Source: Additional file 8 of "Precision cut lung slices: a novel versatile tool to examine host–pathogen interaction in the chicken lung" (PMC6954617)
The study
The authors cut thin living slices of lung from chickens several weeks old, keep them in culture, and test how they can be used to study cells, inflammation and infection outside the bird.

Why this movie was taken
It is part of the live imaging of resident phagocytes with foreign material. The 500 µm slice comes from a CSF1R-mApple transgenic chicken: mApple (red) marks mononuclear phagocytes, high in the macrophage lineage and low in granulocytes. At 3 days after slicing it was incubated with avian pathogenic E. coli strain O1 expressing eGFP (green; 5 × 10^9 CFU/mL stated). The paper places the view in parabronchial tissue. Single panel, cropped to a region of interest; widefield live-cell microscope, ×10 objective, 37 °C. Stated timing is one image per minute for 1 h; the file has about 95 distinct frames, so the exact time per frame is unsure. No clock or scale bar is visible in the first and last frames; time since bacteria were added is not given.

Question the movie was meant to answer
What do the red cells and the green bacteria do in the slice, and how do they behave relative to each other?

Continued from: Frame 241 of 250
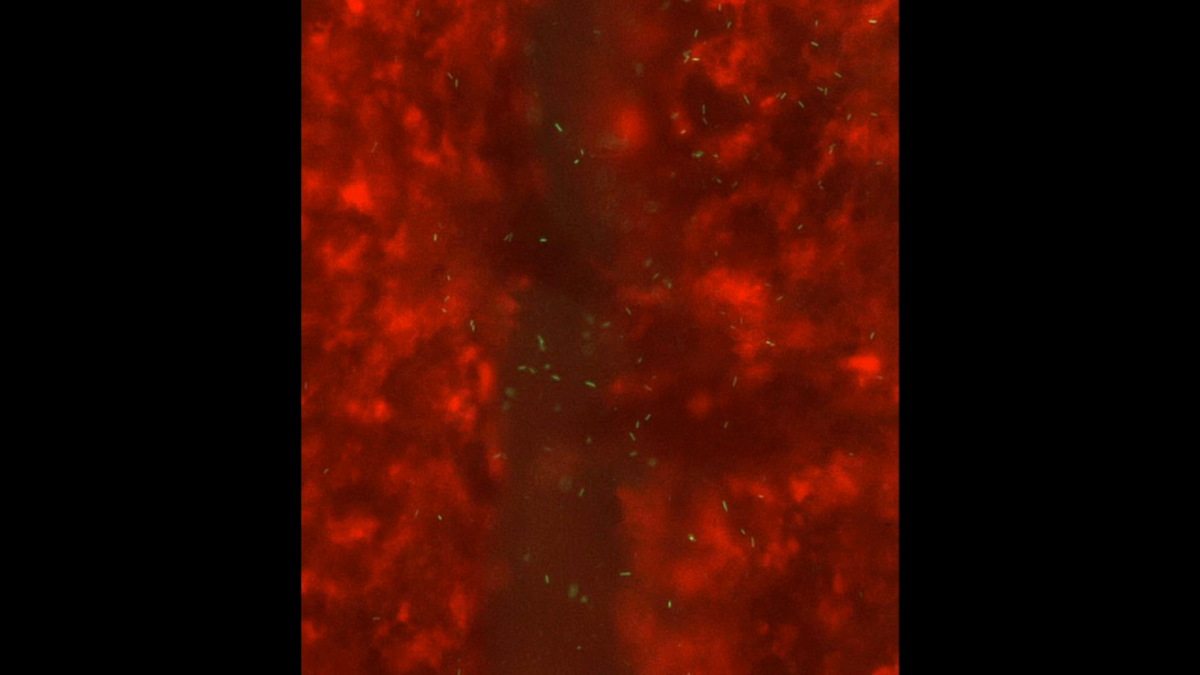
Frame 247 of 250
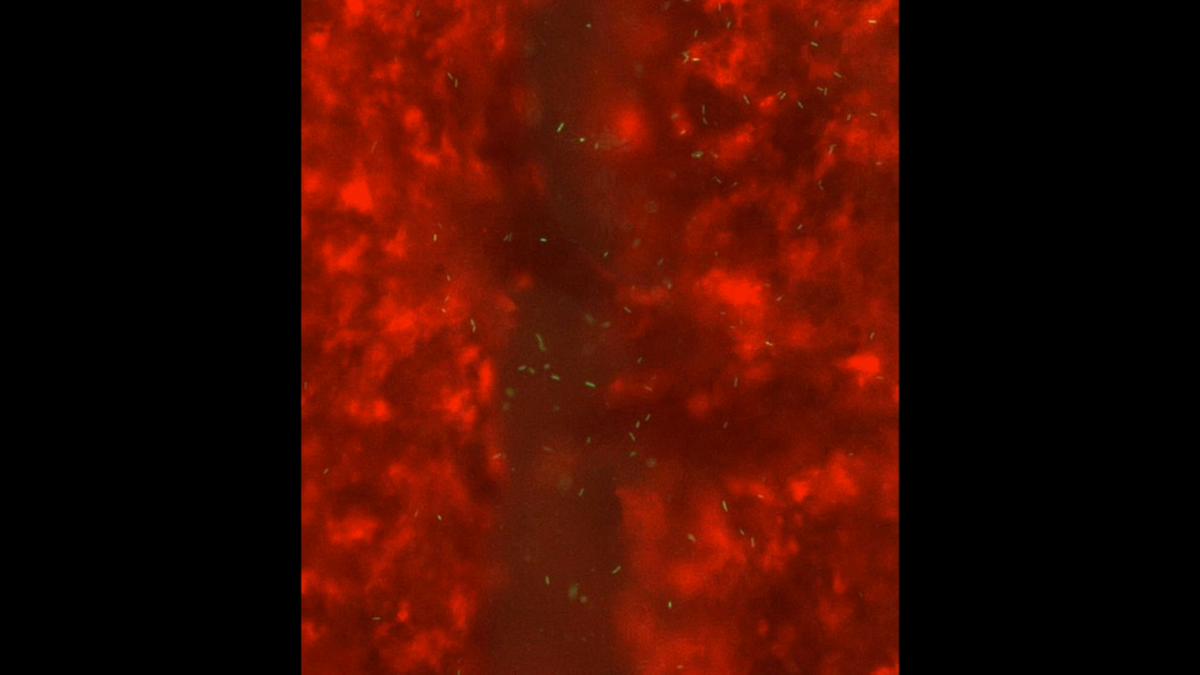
Loosely held bacteria make another round of shifts and turns, while the resident phagocytes keep their shapes. In the upper channel, the first escapee swings from one oblique angle to the opposite one almost in place, while the two daughters below it move up and spread apart again, now lying side by side. Beside the branched cell, two dim bacteria also appear to move two to three lengths up. Movement in one direction at several sites fits a weak current, and the escapee's lack of progress fits catching on a surface.

The bent mid-channel pair extends into a longer, continuous curve, as two rods end to end would, though an elongated cell is possible. At the margin opposite the branched cell, a rod pinched in the middle hinges more sharply, probably near the end of its own division. The rod at the lower margin turns oblique and shifts into the channel. Over the phagocyte-rich tissue, a bright spot becomes a dim oblique rod, probably tilting from end-on rather than losing eGFP in a phagosome.

mApple brightens tissue-wide, yet even with clearer cell outlines no engulfment is visible.

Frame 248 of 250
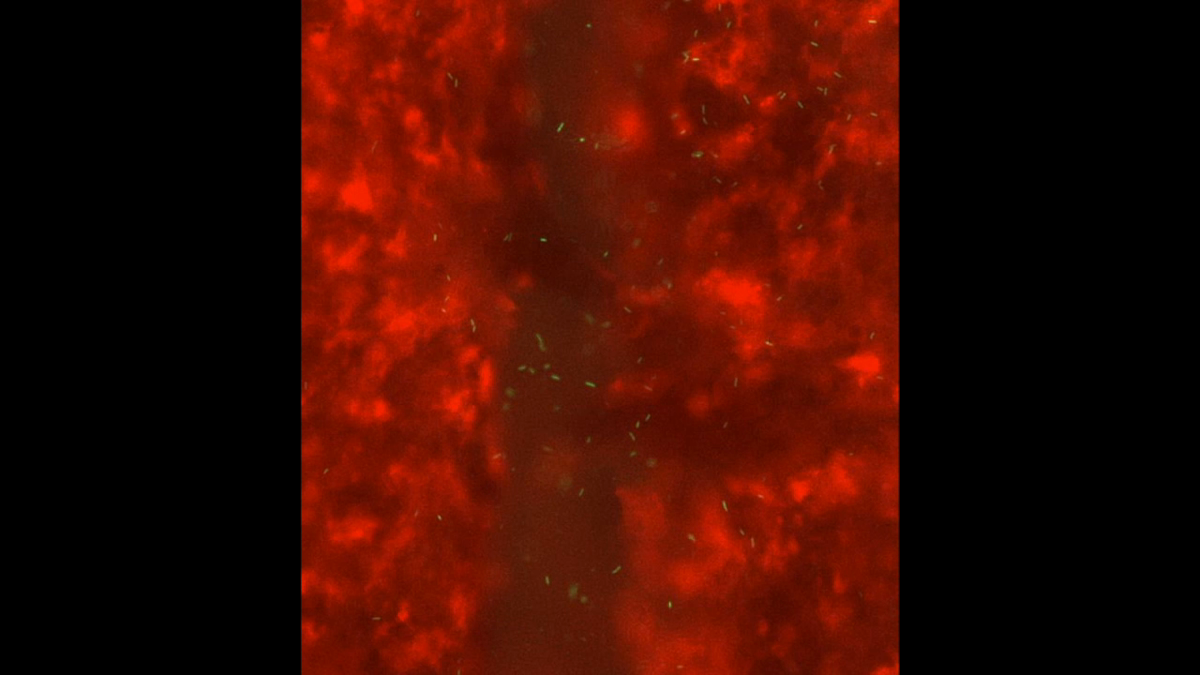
Neither the phagocytes nor the bacteria visibly change here. The escapee and the two daughters below it in the upper channel, the curved mid-channel pair and the rods over the phagocyte-rich tissue all keep their positions and angles, and the mApple-bright cells keep their outlines. This is the same exposure shown again: the film holds each image for about six frames, which leaves 42 distinct images. The stillness therefore says nothing about whether bacteria have become firmly attached or phagocytes have stopped probing. No new contact or engulfment is visible.

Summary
Resident CSF1R-mApple phagocytes form dense networks beside a phagocyte-poor channel, probably an airspace, and probe it from mostly fixed positions. The branched marginal cell retracts, re-extends and reshapes its processes (frames 9–68) while its body stays anchored. A cell within the tissue stretches into a dumbbell (50–68), thins by 73 and gathers up by 91; it then spreads again and draws deeper (115–157). Local actin assembly and actomyosin tension probably drive this.

Most *E. coli* stay put or pivot, as tethered rods would. Some let go: a rod long held at a process tip leaves between frames 163 and 194, and a long rod from a loose group follows (194–199). Every traveller I could follow went the same way along the channel. Several bacteria divide: the follower splits into two half-length rods by frame 223. Phagocytes pursue none of them.

The film holds 42 distinct images, each shown for about six frames. At the stated one per minute it lasts about 41 minutes, placing frames 68, 146 and 194 near 11, 24 and 32 minutes; if it spans the full hour they fall near 16, 35 and 47. mApple dims after the first images and then fluctuates, and focus softens, so several channel rods blur into rings and total bacterial growth cannot be counted.

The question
The movie answers much of it. Living phagocytes change shape in place, and bacteria mostly hold position, pivot, or drift along the channel. Their relationship is mainly contact without capture. Three early candidates for uptake end with the bacterium outside: the rod at the rounded cell leaves (19–50), the rod at the process tip leaves (163–194), and a rod lying across the stretching cell is left behind when that cell moves off (115–157). A streak over a fourth cell passes across it and beyond (163–194). I saw no chase or engulfment, and no consistent turning of processes toward bacteria.

Slice phagocytes are not simply inert: in the authors' bead film a phagocyte visibly carries a bead with it for hours. Other rods that stay over phagocytes here could still be inside, and uptake before filming or later cannot be excluded. In living chickens at 6 hours, this strain was found mainly in CSF1R-negative or low heterophils and rarely in CSF1R-high cells [PMC6967599], so little uptake by mApple-bright cells is plausible.

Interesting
1. *Overlap is not uptake.* A rod sat over one phagocyte's bright body for about half the film, then stood clear at the same site after the cell withdrew. The separation is secure; what held the rod is unknown. Count uptake only when a bacterium travels with its cell, and add outside-only bacterial staining and confocal stacks.

2. *Loose bacteria travel one way.* Weakly held rods leave in turn and go toward the same end of the channel, which suggests a slow current selecting by attachment. Rods over the phagocyte-rich tissue move less (about four-fifths stay in place from frame 146 to 248, against two-thirds in the channel, where blur also hides some). The gathering and opening of the loose group (9–194) probably reflects one long rod turning among anchored ones, since the others lie still once it leaves; a hidden heterophil is a weaker explanation. Test with inert beads, non-motile and adhesin mutants, and a heterophil marker.

3. *Bacteria divide while phagocytes probe.* Rods pinch and part in the channel and at its margin, and at least one daughter drifts off while its sister stays. Division could thus seed new sites faster than these cells clear them. Splitting is clear for the follower and a lower-channel rod, and its balance with killing is untested. Compare growth in slices with and without phagocytes, over several hours and in focus.

